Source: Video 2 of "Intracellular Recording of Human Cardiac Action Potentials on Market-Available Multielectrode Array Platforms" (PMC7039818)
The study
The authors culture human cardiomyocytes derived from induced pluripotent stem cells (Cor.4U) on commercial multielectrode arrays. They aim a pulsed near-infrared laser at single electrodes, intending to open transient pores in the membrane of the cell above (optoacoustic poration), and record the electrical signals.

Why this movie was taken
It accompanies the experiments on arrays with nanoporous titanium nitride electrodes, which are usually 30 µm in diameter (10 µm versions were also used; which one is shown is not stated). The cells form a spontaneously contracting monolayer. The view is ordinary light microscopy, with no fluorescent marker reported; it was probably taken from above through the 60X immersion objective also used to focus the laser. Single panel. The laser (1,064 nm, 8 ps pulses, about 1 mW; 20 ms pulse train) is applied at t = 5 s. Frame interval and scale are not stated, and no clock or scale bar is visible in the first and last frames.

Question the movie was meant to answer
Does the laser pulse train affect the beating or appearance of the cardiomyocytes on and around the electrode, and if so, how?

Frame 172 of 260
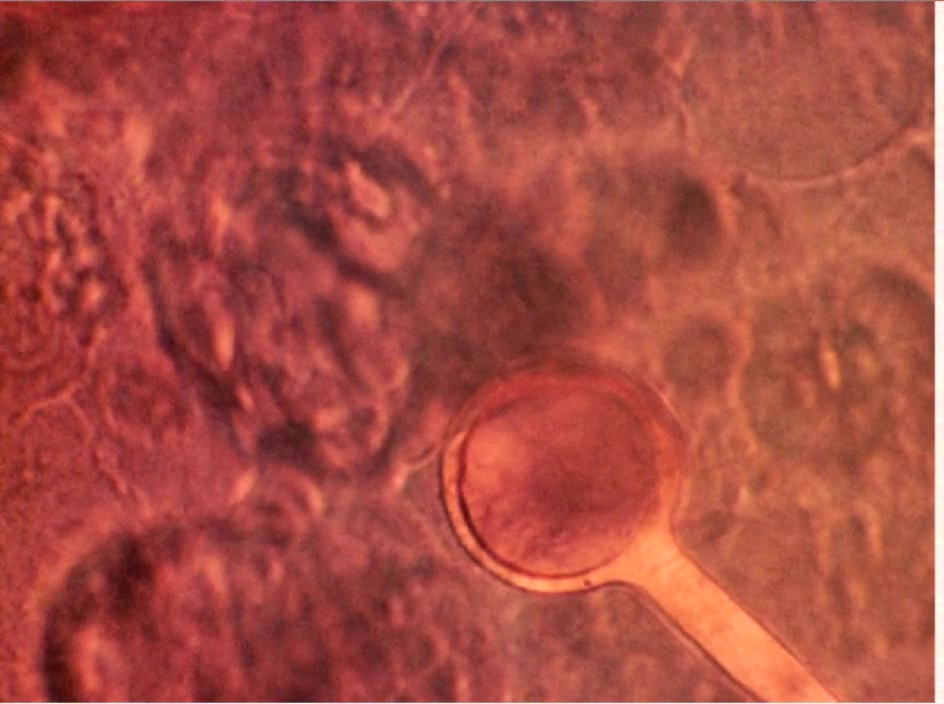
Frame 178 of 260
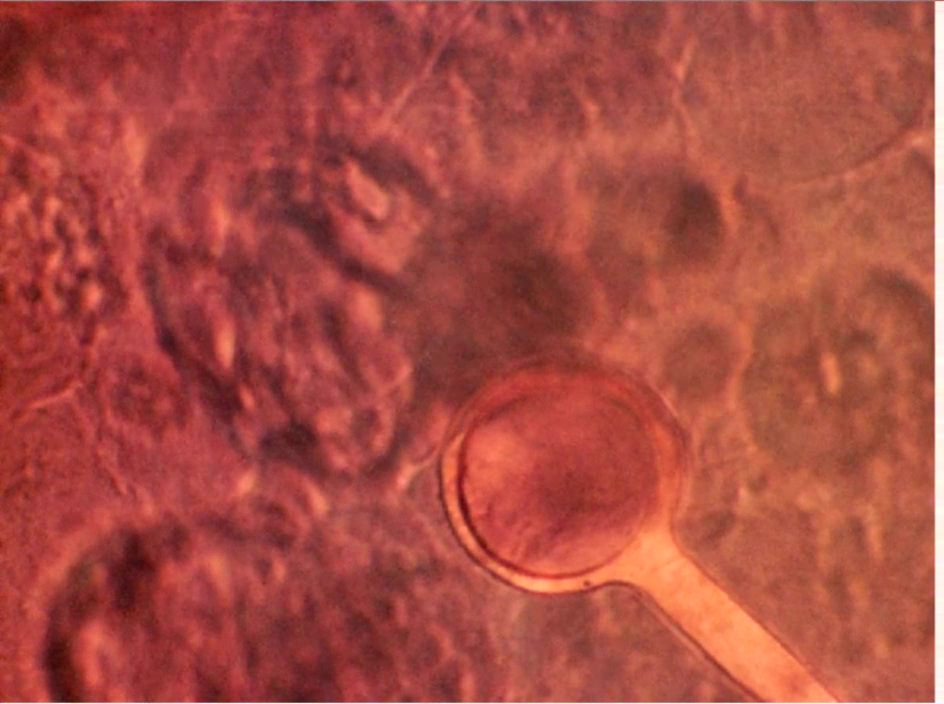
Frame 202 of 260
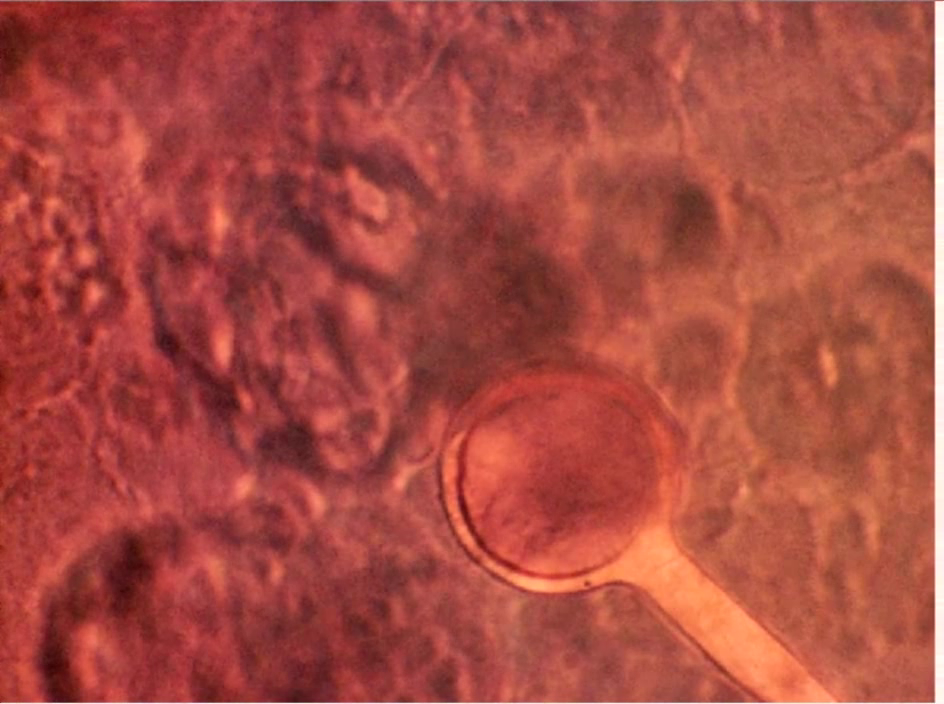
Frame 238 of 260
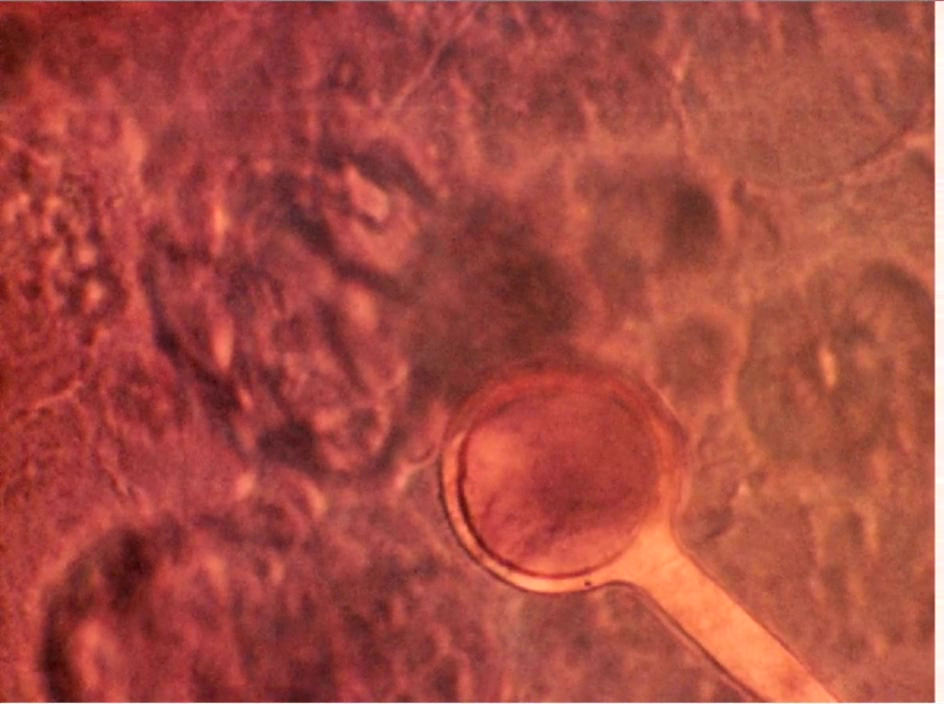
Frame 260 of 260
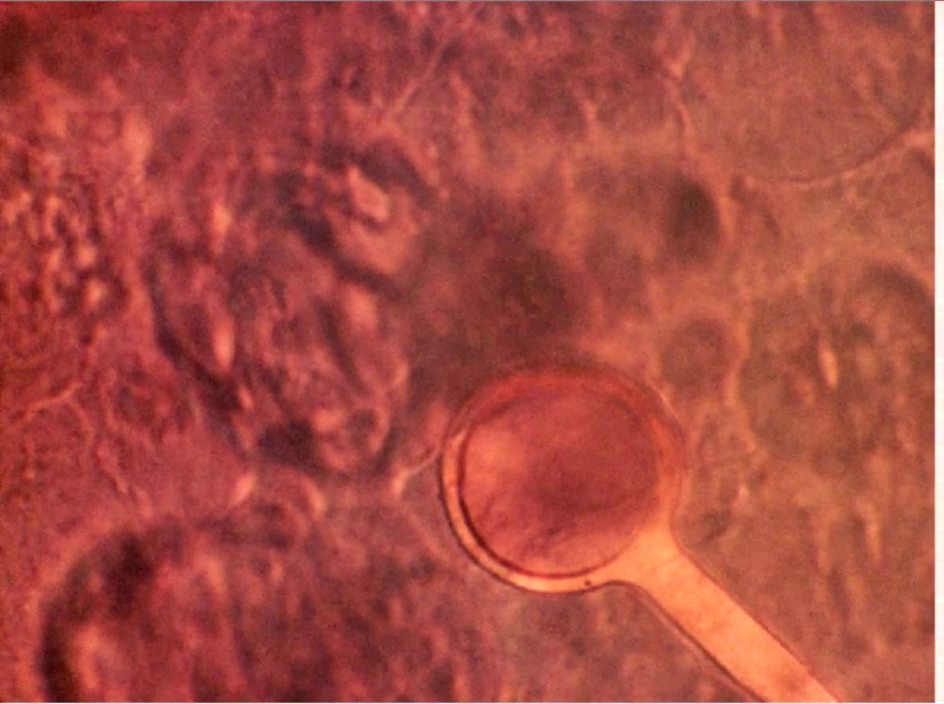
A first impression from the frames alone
Resting tissue is drawn slowly toward the laser spot, with no bleb, gap or change in beating rate. Seen: the notes' tracking puts resting positions on both sides of the spot closer to it from about 0.8 s after the flash. The shift grows over several beats to about 1.5% of the electrode's width and levels off, while the rim and the cells across the electrode keep their places. Before the pulse, these resting positions repeat. The shift is too small to judge by eye on the contact sheets. Known: membrane disruption can admit calcium and leave myosin engaged. Inference: the struck cell may hold a mild local contracture that builds up beat by beat, although poration is usually judged harmless when rhythm is unchanged. Alternatives are cytoskeletal stiffening, changed adhesion to the titanium nitride, cell height change or local heating. A focus change confined to this area would also mimic it. There is one trial of under 4 s after the pulse.

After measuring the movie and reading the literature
Heart cells slowly draw together after laser pulse
In the one movie available, after a brief laser pulse that the authors describe as having no effect, tissue around one edge of the electrode is slowly drawn together by roughly 0.15 to 0.5 micrometres over the next few heartbeats, while the beat rate stays the same; whether the laser caused it, and how, is untested.

This is one laser pulse in one field, with no sham pulse, repeat, calcium or force measurement. The movement is well established in these pixels; its cause is not.

The paper uses this movie to say that beating frequency is unchanged and that the light has no effect on the porated cell. The first holds: the beat interval is 18.35 frames before and 18.34 after. The second does not hold for the tissue's resting position.

I compared each beat with a phase-matched average of six earlier beats. After the pulse, 136 of 140 tiles within 240 px of a point at the near electrode edge are displaced toward it, and 139 of 140 once a whole-field shift, scale and shear are removed. The true choice of post-pulse beats ranks first among 210 relabelings. Timing errors of one frame make no difference, high-pass filtering leaves the effect, and unlasered Movie S1 has no comparable convergence.

The pull emerges about half a second after the flash and grows over four to five beats, slowing late. It is larger at rest than in contraction in 111 of 126 affected tiles. The first reader was right about slow convergence without a rate change, but the movement does not aim at the flash. Its best centre lies about 120 px (my estimate 19 um) away, although the strongest compression lies between the two. Tissue across the electrode moves too.

Several measurements weaken a simple contracture. The pull comes mainly from above and right; from the left and below-left it is only 0.10-0.36 px. Beat excursion is unchanged, and distant tiles also shift by about 0.5 px in no consistent direction. The pattern is unlike normal contraction. Sharpness falls about 8% beside the spot, which could mean a thicker cell or a local focus change.

I still favour mild local shortening, at about 55%, because tissue from several sides approaches one compressed region, more so at rest. Sliding after altered adhesion is the main rival. Heat from a 20 ms train should fade rather than build, and a cut should recoil outward; both are inferences.

A laser-struck osteoblast-like cell is known to contract after a calcium rise and pull its neighbours. What would be new is a smaller, slower form in a beating heart-cell culture. None of the paper's four figures plots motion, and the supplement legends name none. Sham and off-cell pulses, repeats, calcium imaging and a myosin inhibitor would decide.

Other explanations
1. Altered adhesion, stiffness or a released far-side attachment, so tissue slides toward the near edge; about 22%. For: strong one-sidedness, electrode tissue moving left, stretch at its far side. Against: tissue above moves down and tissue below-right moves up-left to the same region. Needs adhesion or traction imaging; cannot be run here.

2. Local focus, height or lensing change as sole cause; about 9%. For: sharpness falls about 8% only beside the spot. Against: inward motion out to 240 px, while the readable rim moves 0.42 px at most. A global focus or scale change is disfavoured by the affine test (139 of 140 tiles still inward). Needs a focal stack.

3. Spontaneous shift coinciding with the pulse; about 8%. For: one trial; far tiles also shift 0.5 px. Against: true labelling first of 210; nothing similar in six pre-pulse beats or S1.

4. Heating; about 4%. For: pulsed light absorbed by the electrode. Against: growth for over 2 s after a 20 ms train (inference; temperature not measured).

5. Camera or tracking artefact; about 2%. For: afterglow over about 8 frames after the flash. Against: the shift grows after it has gone, survives high-pass filtering and timing shifts.

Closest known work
Nearest: PMC2324012 (opened, passages). Femtosecond laser on single osteoblast-like cells: calcium rise, contraction in nearly all cases (n = 11), radial displacement of neighbours by image correlation, strains of order 20%. Same: point laser, then surrounding cells drawn in. Different: non-muscle cells, 500 ms at 8-15 mW, larger strain, no beating, no electrode. Left as new: a small, slow version in one beating human cardiomyocyte culture after electrode poration, with unchanged rhythm and a larger shift at rest; calcium and contraction are not shown here.

PMC6403391 (opened, passages): single Z-disc ablation in hPSC and rat cardiomyocytes; no significant calcium-homeostasis difference; reduced area and extent at 24 h in one group. Different: sarcomere cut, much longer times.

PMC11854871 (opened, passages): laser poration of neurons described as not altering spontaneous electrical activity; no mechanical measurement in the passages read.

Not opened, abstract openings only: PMC8698600 and PMC8177425 (laser sarcomere damage); PMC8484475 (membrane-disrupting myotoxin, calcium rise and hypercontraction in cardiomyocytes).

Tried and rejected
Whole-window tracking against a median image mixed beat phase with slow shift; replaced by phase-matched tiles. The first beat has a settling drift of similar size to the late rim shift (about -0.4 px on the lower rim) and was left out of the baseline. Rejected as explanations: beat timing error, global shift/scale/shear, shading or afterglow, rate change, stronger ordinary systole, reduced excursion. Not explained: the 0.5 px incoherent far-field shift. Literature searches found no report of laser poration drawing in cardiomyocyte neighbours; they match only titles and abstracts of open papers.

